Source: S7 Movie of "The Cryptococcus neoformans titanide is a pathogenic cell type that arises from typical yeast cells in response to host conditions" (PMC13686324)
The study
The authors characterise the "titanide", a small oval cell (2–4 µm) of the fungal pathogen C. neoformans that appears in titan-inducing culture (serum in PBS, 37 °C, 5% CO2). They compare it with ordinary yeast grown in rich medium (YPD).

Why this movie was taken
It is part of the tests of how the fungus interacts with immune cells. J774 mouse macrophages (the large, irregular or elongated cells), stimulated with IFN-γ and LPS, were mixed with H99 strain fungal cells at 3 fungi per macrophage. The fungi had been coated (opsonised) with the anti-capsule antibody 18B7. Part A uses YPD yeast; part B uses titanides filtered from 72-hour cultures. The file appears to join A then B, judging from its first and last frames, so the clock probably restarts; exactly where is unsure. The images are greyscale, with no fluorescent marker described. Imaged every 20 min for 2 h; the printed clock appears to be hours:minutes. Scale bar 10 µm.

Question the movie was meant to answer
How do macrophages and antibody-coated fungal cells of each type interact over two hours, and do the two types differ?

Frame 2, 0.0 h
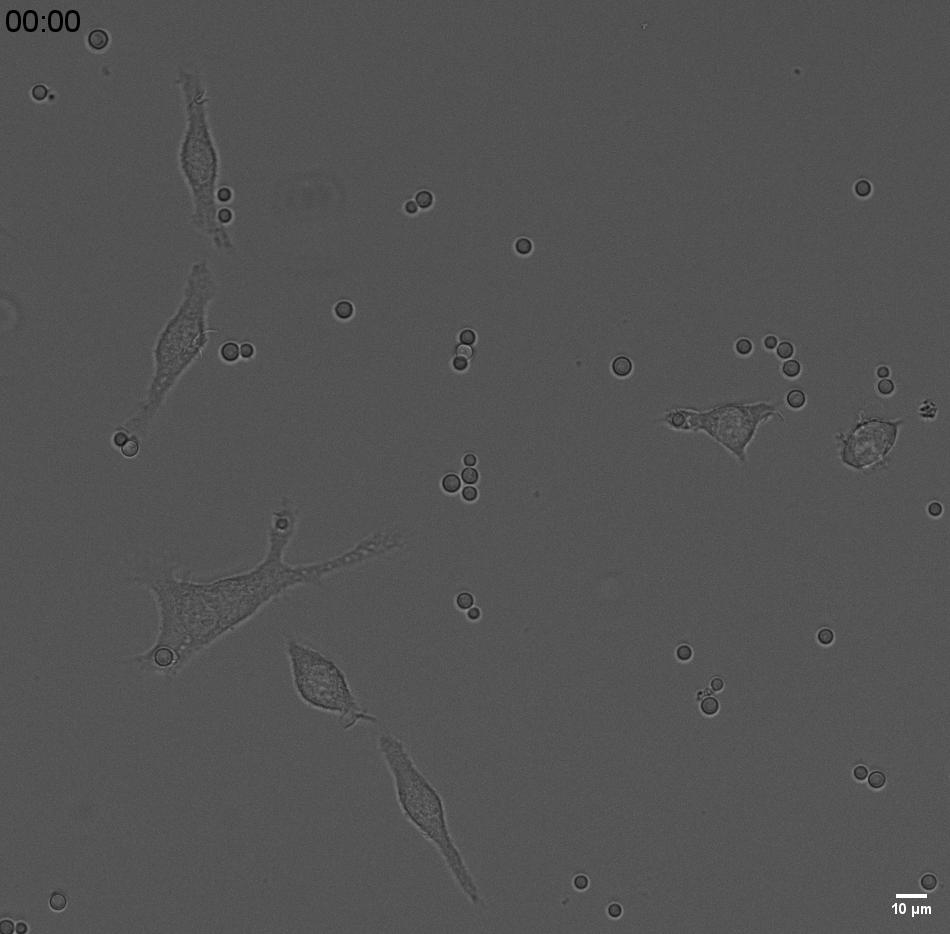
The system is an encounter between a hunter and an immobile prey. J774 macrophages, primed by IFN-γ and LPS, crawl and probe with actin-driven protrusions, whereas *Cryptococcus* yeast cannot move by themselves, so contact depends on settling, drift and macrophage reach. The polysaccharide capsule normally hinders uptake. Here, antibody 18B7 binds the capsule, and from other work its exposed Fc tails engage macrophage Fcγ receptors, triggering actin to push membrane around the fungus and close a phagosome. The experiment asks how this plays out over two hours, and whether small titanides are handled differently from ordinary yeast.

The opening title card names this section as opsonised YPD yeast, and the cells fit: the fungi are round, mostly about 4–6 µm, and several large-and-small pairs are probably mothers with buds or recently separated daughters. Prey is plentiful, with roughly 40 yeast in view for seven macrophages. The macrophages are spread, some spindle-shaped and one broadly branched, which suits adherent, exploring cells. Most yeast are still free, but interaction has already begun. The branched macrophage holds one yeast at a corner of its body and another in a protrusion, and a triangular cell has one within its extended process. These look engulfed, though a single transmitted-light plane cannot exclude yeast lying on the surface. Other yeast merely touch the flanks or tips of macrophages.

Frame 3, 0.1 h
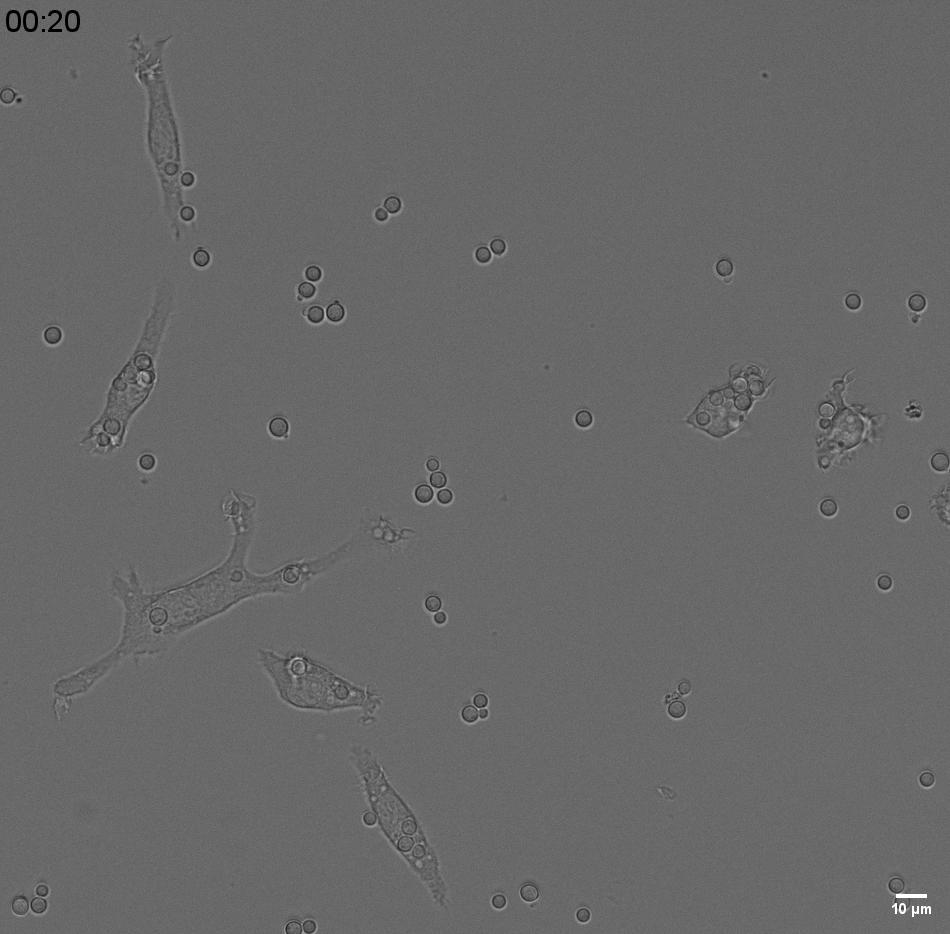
The macrophages have moved from contact to rapid engulfment: by the printed clock, 20 minutes separate these frames, and nearly every macrophage now seems to hold yeast. The second spindle cell has drawn in its long tail, and yeast now lie in its body and ruffled end; the lowest spindle cell has gone from none to about three. Such speed fits Fcγ-receptor uptake of 18B7-coated capsule, with actin driving the ruffles and cups. The triangular macrophage has rounded up around several yeast, some perhaps still only bound.

In the branched cell, the two yeast noted earlier have apparently moved inward from the periphery, as if their phagosomes were being carried along microtubules, probably by dynein. Contact is not always enough at once: the uppermost macrophage now has one yeast inside, yet two others lie outside its flank. Free yeast shifted too much between these frames to say whether these are the same two that touched it before. Several free yeast bear tiny buds, suggesting continued growth, although the same drift prevents matching individual cells.

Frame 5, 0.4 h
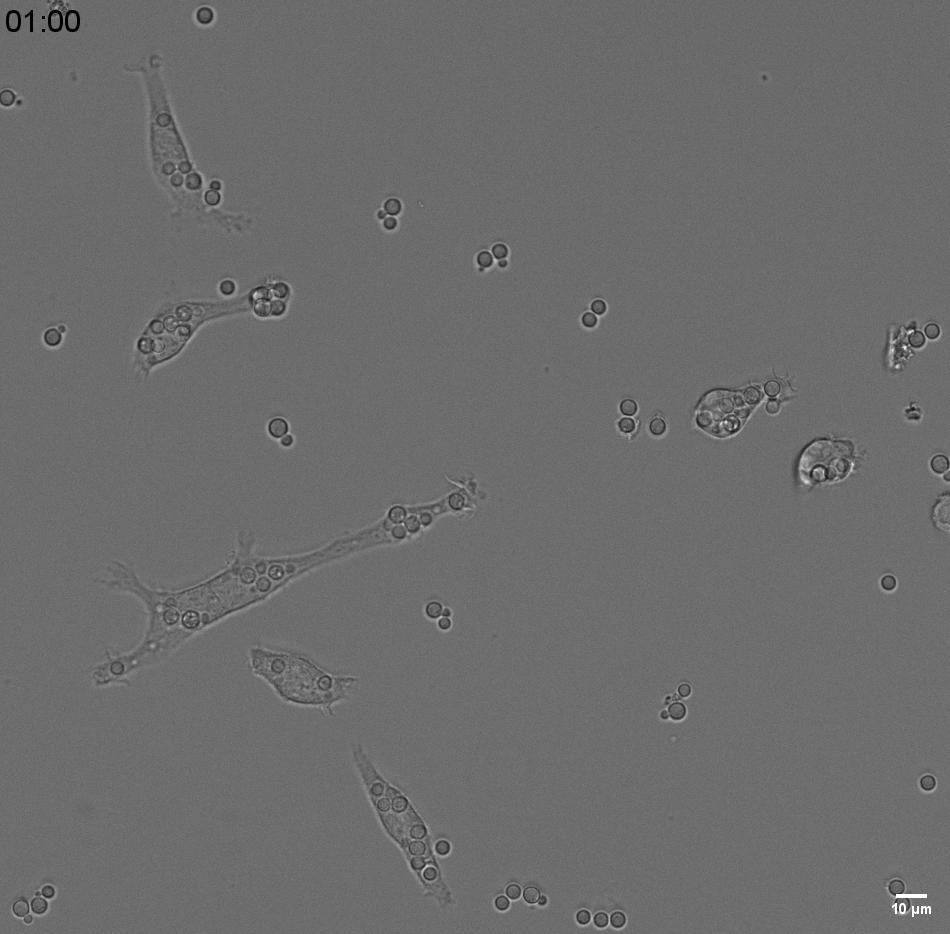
The macrophages are now hunting beyond their immediate surroundings, capturing clustered yeast with long protrusions. The second spindle cell turned a ruffled process toward a nearby cluster, and 20 minutes later its tip held a tight clump of at least four yeast. The branched cell's arm likewise reached a neighbouring group of four, which now seems to lie within it. This steering may be chemotactic, though random probing that stops on antibody contact could look the same. The branched cell also retracted its upper protrusion, apparently drawing that yeast into its body.

Earlier I doubted the uppermost macrophage's two flank yeast, but they now appear internal, so their uptake was slow rather than refused. The small cell beneath the branched one still holds two, probably limited by encounters.

Free yeast keep growing: some stayed in place, and one isolated cell's tiny bud clearly enlarged over 40 minutes. Thus 18B7 coating does not stop budding, and targets increase while macrophages feed.

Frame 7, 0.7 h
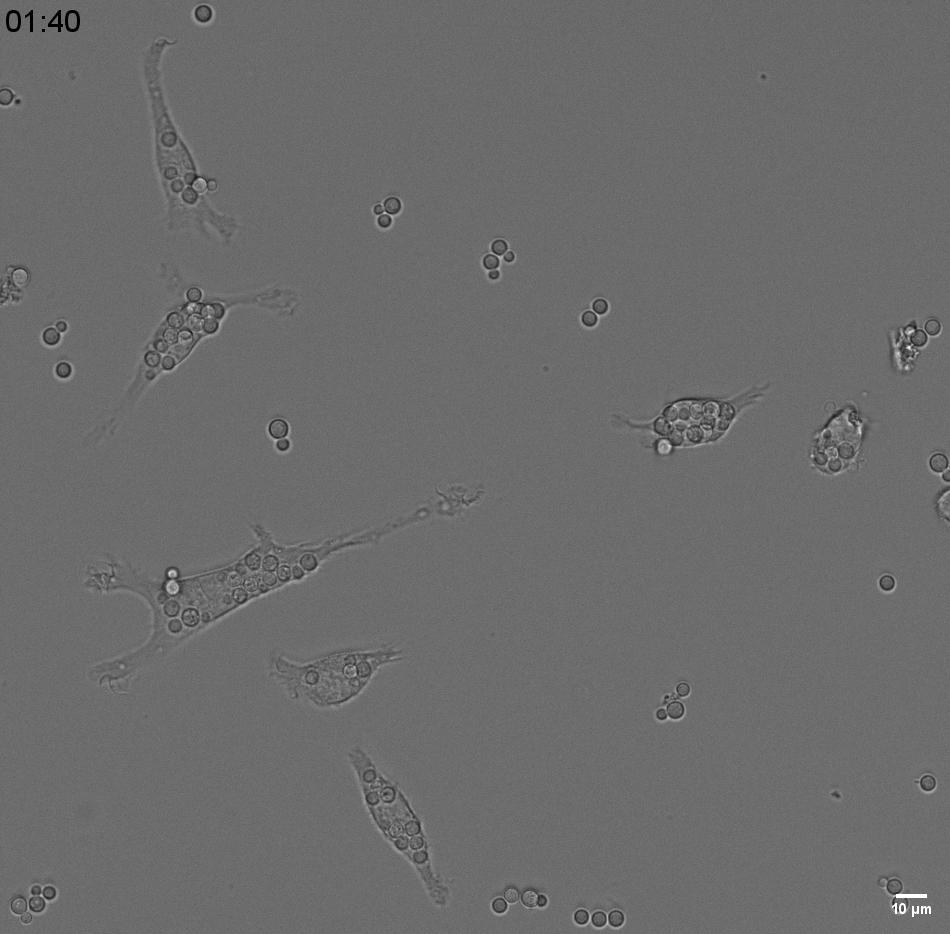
The macrophages are now carrying their catch inward while still feeding. In the branched cell, the yeast held in the long arm moved only modestly inward in the first 20 minutes, then reached the main body by 01:40. The arm kept its length and ruffled tip, so simple retraction cannot explain the shift. This strengthens the case for phagosome transport, probably by dynein along microtubules, at an average of about 1 µm/min. The second spindle cell likewise drew its clump into the body, then spread slender, empty protrusions, probably freeing them to probe again.

The small cell beneath the branched one reached toward a three-yeast cluster. That cluster is now gone and the cell holds extra yeast, supporting limited encounters rather than poor appetite. The triangular cell moved back over three neighbours and holds about ten.

Bright, defocused yeast on several macrophages probably sit on their upper surface, bound but not engulfed. Free yeast still enlarge their buds, and engulfed ones look intact, so killing is not evident.

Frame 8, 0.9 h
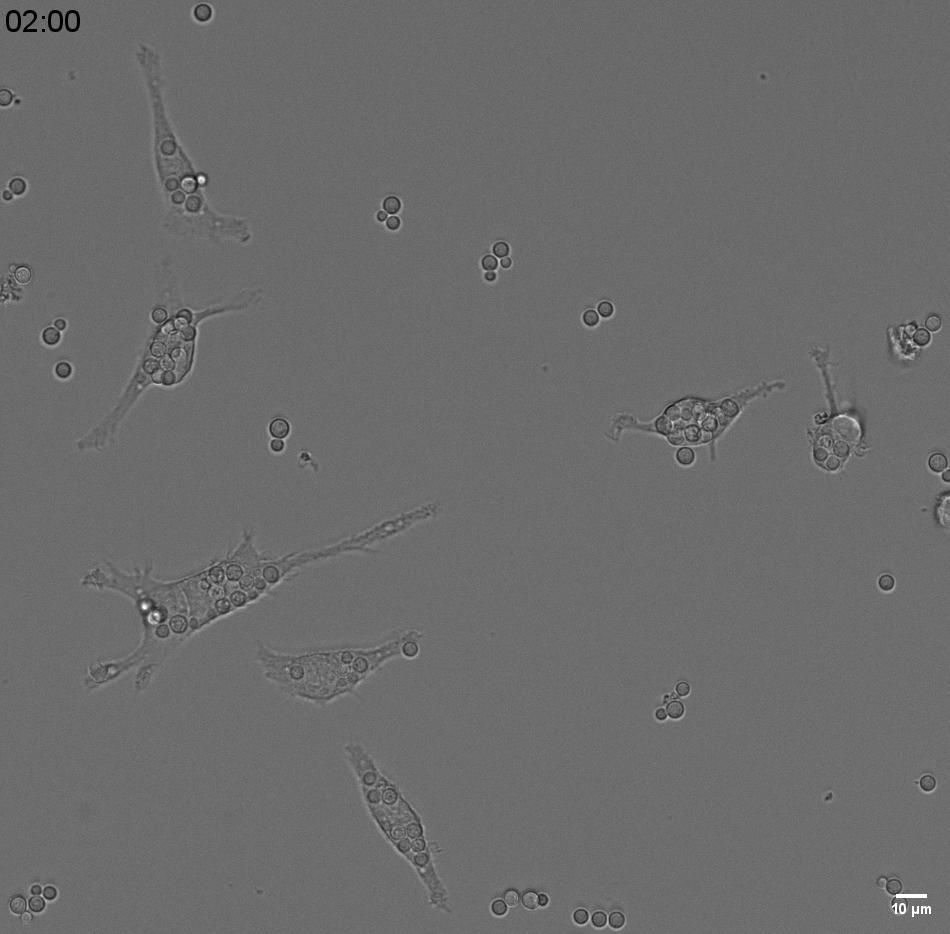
By two hours, the macrophages are mostly rearranging what they have already eaten, and uptake has slowed. The remaining free clusters lie mostly out of reach and stay uneaten, so local prey depletion is a likely cause, though full macrophages may also feed less. The small cell beneath the branched one is an exception: it extended an arm whose tip now contacts a newly arrived yeast, not clearly engulfed.

In the branched cell, the yeast at the base of the long arm moved about 12 µm into the body, nearly as far as the arm's tip withdrew, whereas those at the opposite end shifted only about 4 µm the same way. The cell is therefore not simply sliding as a block: the two groups are drawing together around the nucleus. Retraction of the arm pulling cytoplasm with it, continued phagosome transport, or both could do this. The second spindle cell packed its yeast into a rounder body beside a clear compartment, possibly a vacuole. The rightmost small cell pushed out a long process and gained a large clear bulge, perhaps a vacuole or bleb.

The triangular cell's bright, defocused yeast now lies in focus just outside its edge, supporting binding without engulfment. No yeast visibly lyses or is expelled, though this cannot tell us whether they are alive.

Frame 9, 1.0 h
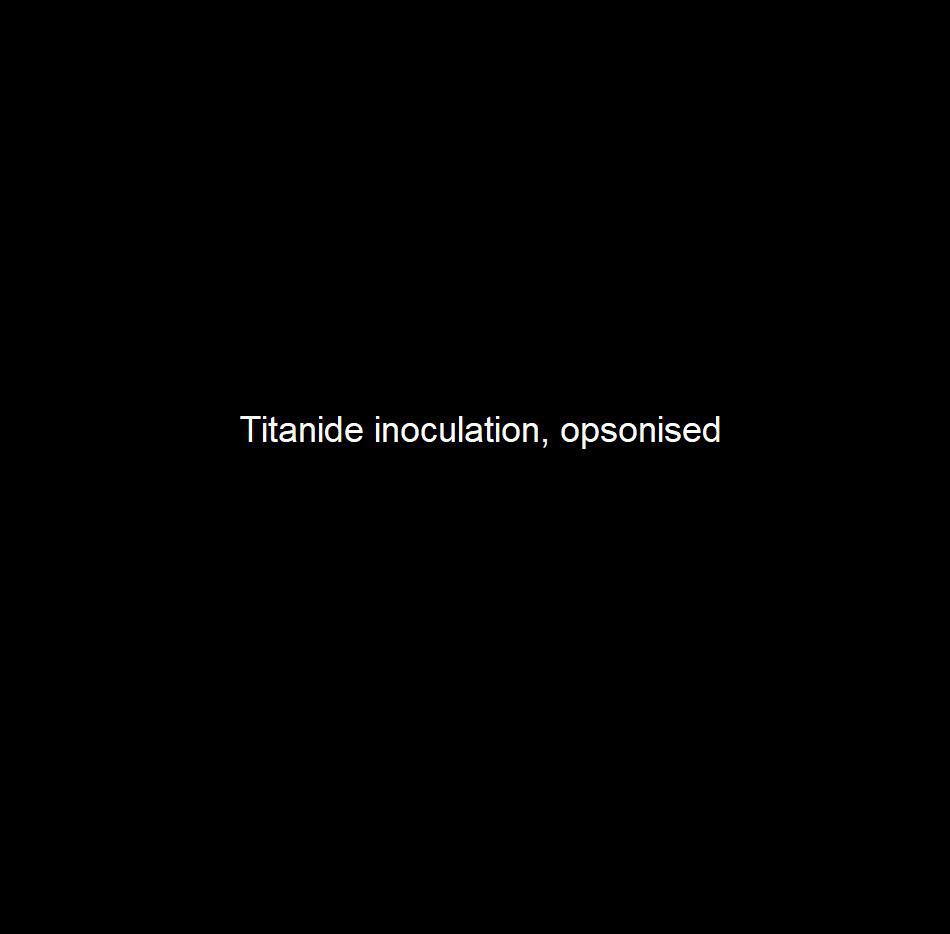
The yeast experiment has ended, and a new population of macrophages is about to meet opsonised titanides; this title card shows no cells, so nothing can be said yet about how they respond. It closes the YPD section, whose macrophages finished two hours loaded with apparently intact fungi, with free clusters left out of reach.

Titanides present a different target: oval, 2–4 µm, and grown in serum at 37 °C with CO2, conditions known from other work to induce capsule. Their smaller size should need less membrane per phagosome, so each macrophage could perhaps hold more. However, 18B7 binding depends on capsule structure, so titanides may carry a different density of Fc tails, and small, light cells may settle more slowly and meet macrophages less often. Differences in uptake could therefore reflect encounter, antibody binding or engulfment.

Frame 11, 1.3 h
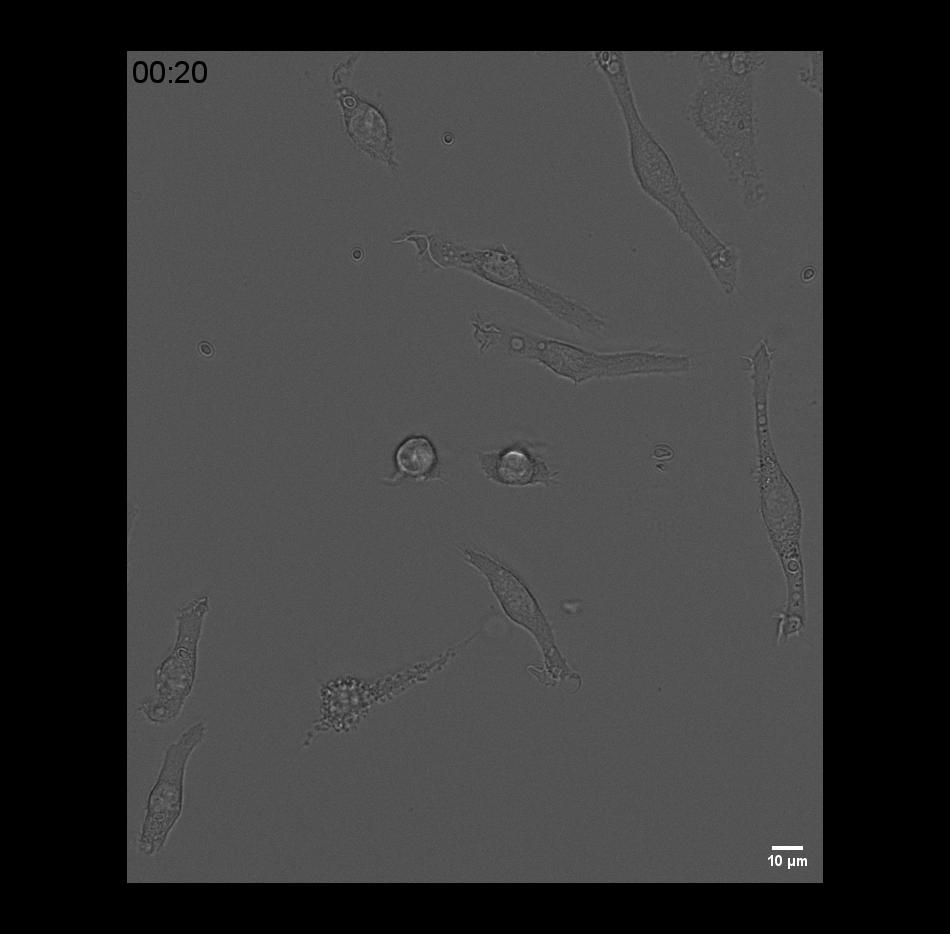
The macrophages are beginning to meet titanides, but encounters look sparse. Only two or three fungi were in view at 00:00, beside about a dozen macrophages; by 00:20 about four small free ovals, roughly 3–4 µm, lie between the cells. This fits slow settling, though drift into the field would look the same. At this stage supply probably limits uptake more than Fcγ-receptor recognition does.

Meanwhile the macrophages spread and ruffle. The topmost one went from round to elongated and now holds a probable titanide in its neck. The rightmost one lengthened its lower process to about where a free round cell had lain; that cell is gone, and the process now holds a ring-like body about 4 µm across as well as another in its ruffled tip, suggesting capture. The upper-right spindle cell has an oval body in the tip of its upper process, and both cells at the lower left contain oval bodies, one already there at 00:00, so some uptake may have preceded filming. Round bodies elsewhere are ambiguous: the clear ones behind ruffles may be macropinosomes, fluid gulped as ruffles fold back.

One macrophage with a thin process became covered in beads. This resembles blebbing and may be early death, but no fungus is clearly visible inside to blame.

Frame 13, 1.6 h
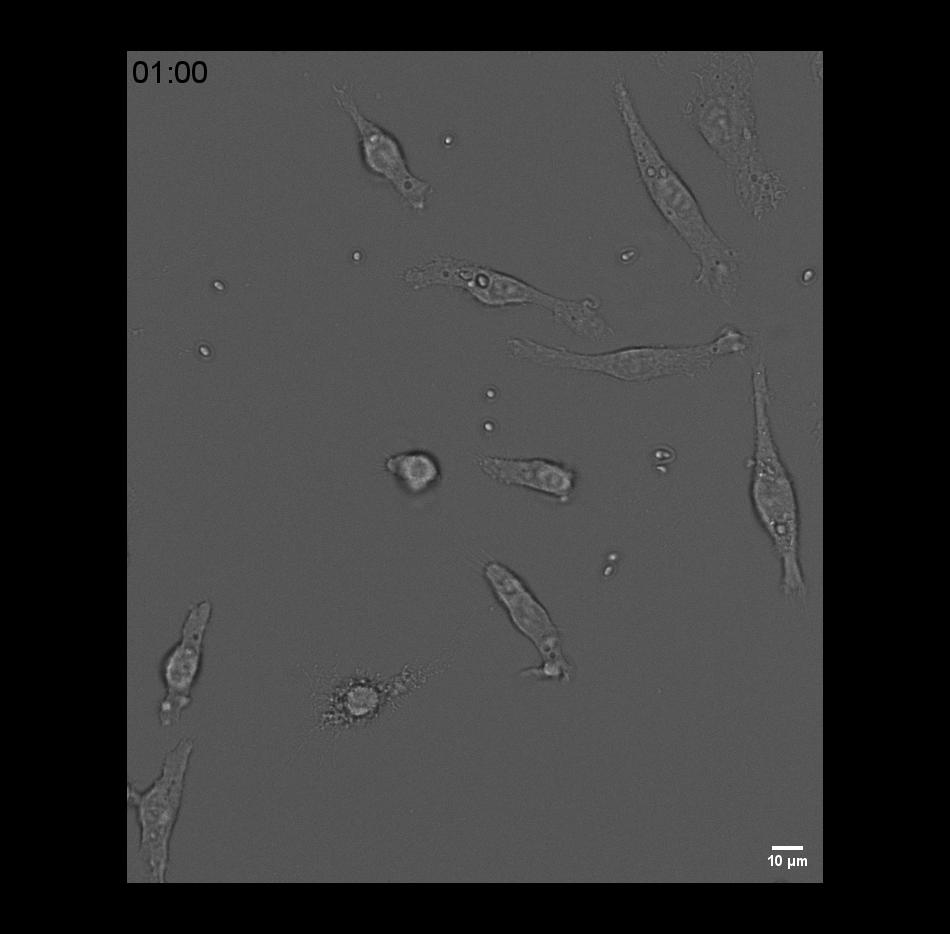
Titanides are still settling out, and macrophages take up only those they happen to reach. New ovals appear and then hold their positions, including a pair beside the lower central macrophage, which supports settling over drift. Most stay uneaten, including two that arrived about 10 µm from a small central macrophage, so encounter still seems limiting.

Where contact occurs, uptake looks normal. A titanide beside the arm of the upper central macrophage at 00:40 is gone by 01:00, and two ovals now sit near its nucleus, one of them probably present by 00:40, so at least one was probably engulfed. The oval in the upper-right spindle cell's process tip seems to have travelled inward: one lies near the nucleus at 00:40 and two lie beside it at 01:00. The rightmost cell's ring-like body has likewise come to lie against its nucleus. At 00:40 and 01:00 these bodies shine as free titanides do in the same focus, which makes capture more likely.

The neighbouring spindle cell reversed polarity, ruffling at its opposite end, and its large clear bodies vanished, favouring macropinosomes over fungi. The beaded macrophage shrank to a compact core with fine filaments, probably retraction fibres of a dying cell.

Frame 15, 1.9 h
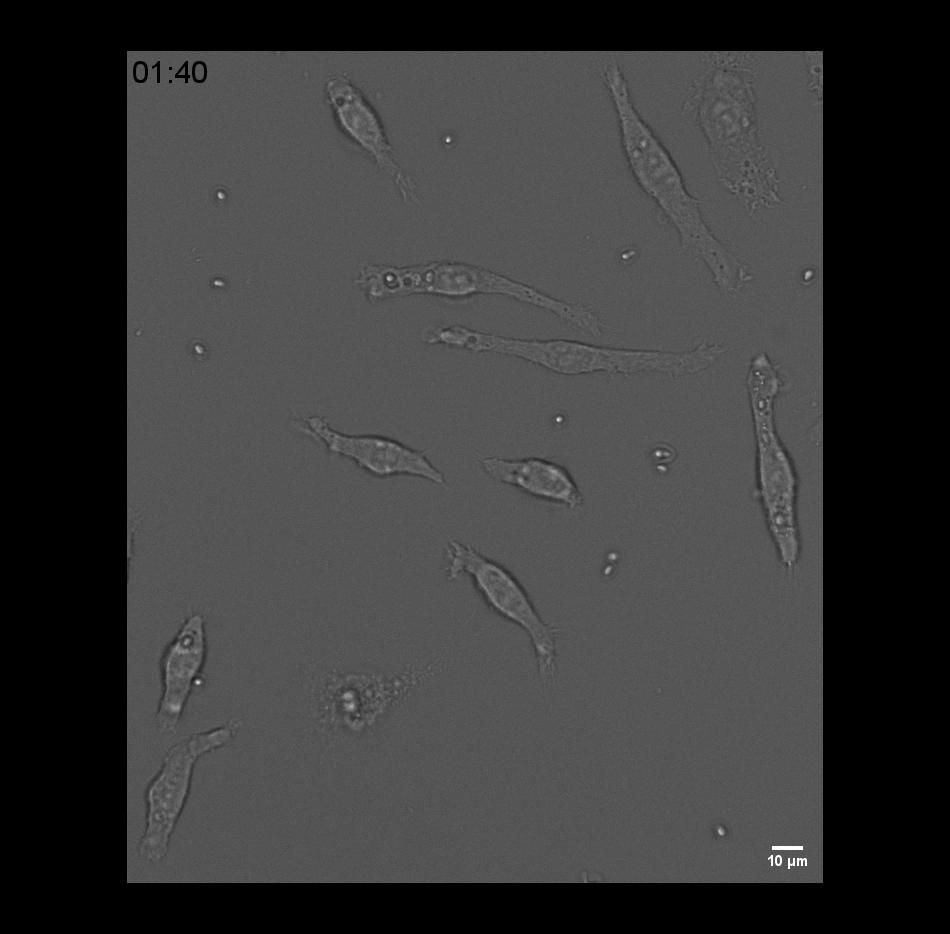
The macrophages are repeatedly reversing polarity, and this brings more titanides within reach. The upper central cell crawled roughly 15 µm, and its ruffled front now covers the spot beside which a stationary titanide lay at 01:20; that titanide is gone and a new, strongly refractile round body sits just behind the front, so this is the best-documented capture so far. Similarly, a titanide that appeared at 01:20 near the rightmost cell's upper process disappeared as that end broadened and ruffled, and an oval body now lies within that process.

The small central macrophage gained a ring-like body as its two neighbouring titanides vanished from their places. One may have been engulfed and the other displaced, since a single free cell now lies farther off, but the ring is no longer clear at 01:40.

The lower central macrophage switched its ruffling away from the nearby pair, which stays uneaten, favouring chance encounter over strong chemotaxis. The upper-right cell keeps its two ovals beside the nucleus, and the rightmost cell keeps its round body, as retained phagosomes should; macropinosomes would be expected to shrink. The beaded macrophage has lost its contrast, supporting death, cause unknown.

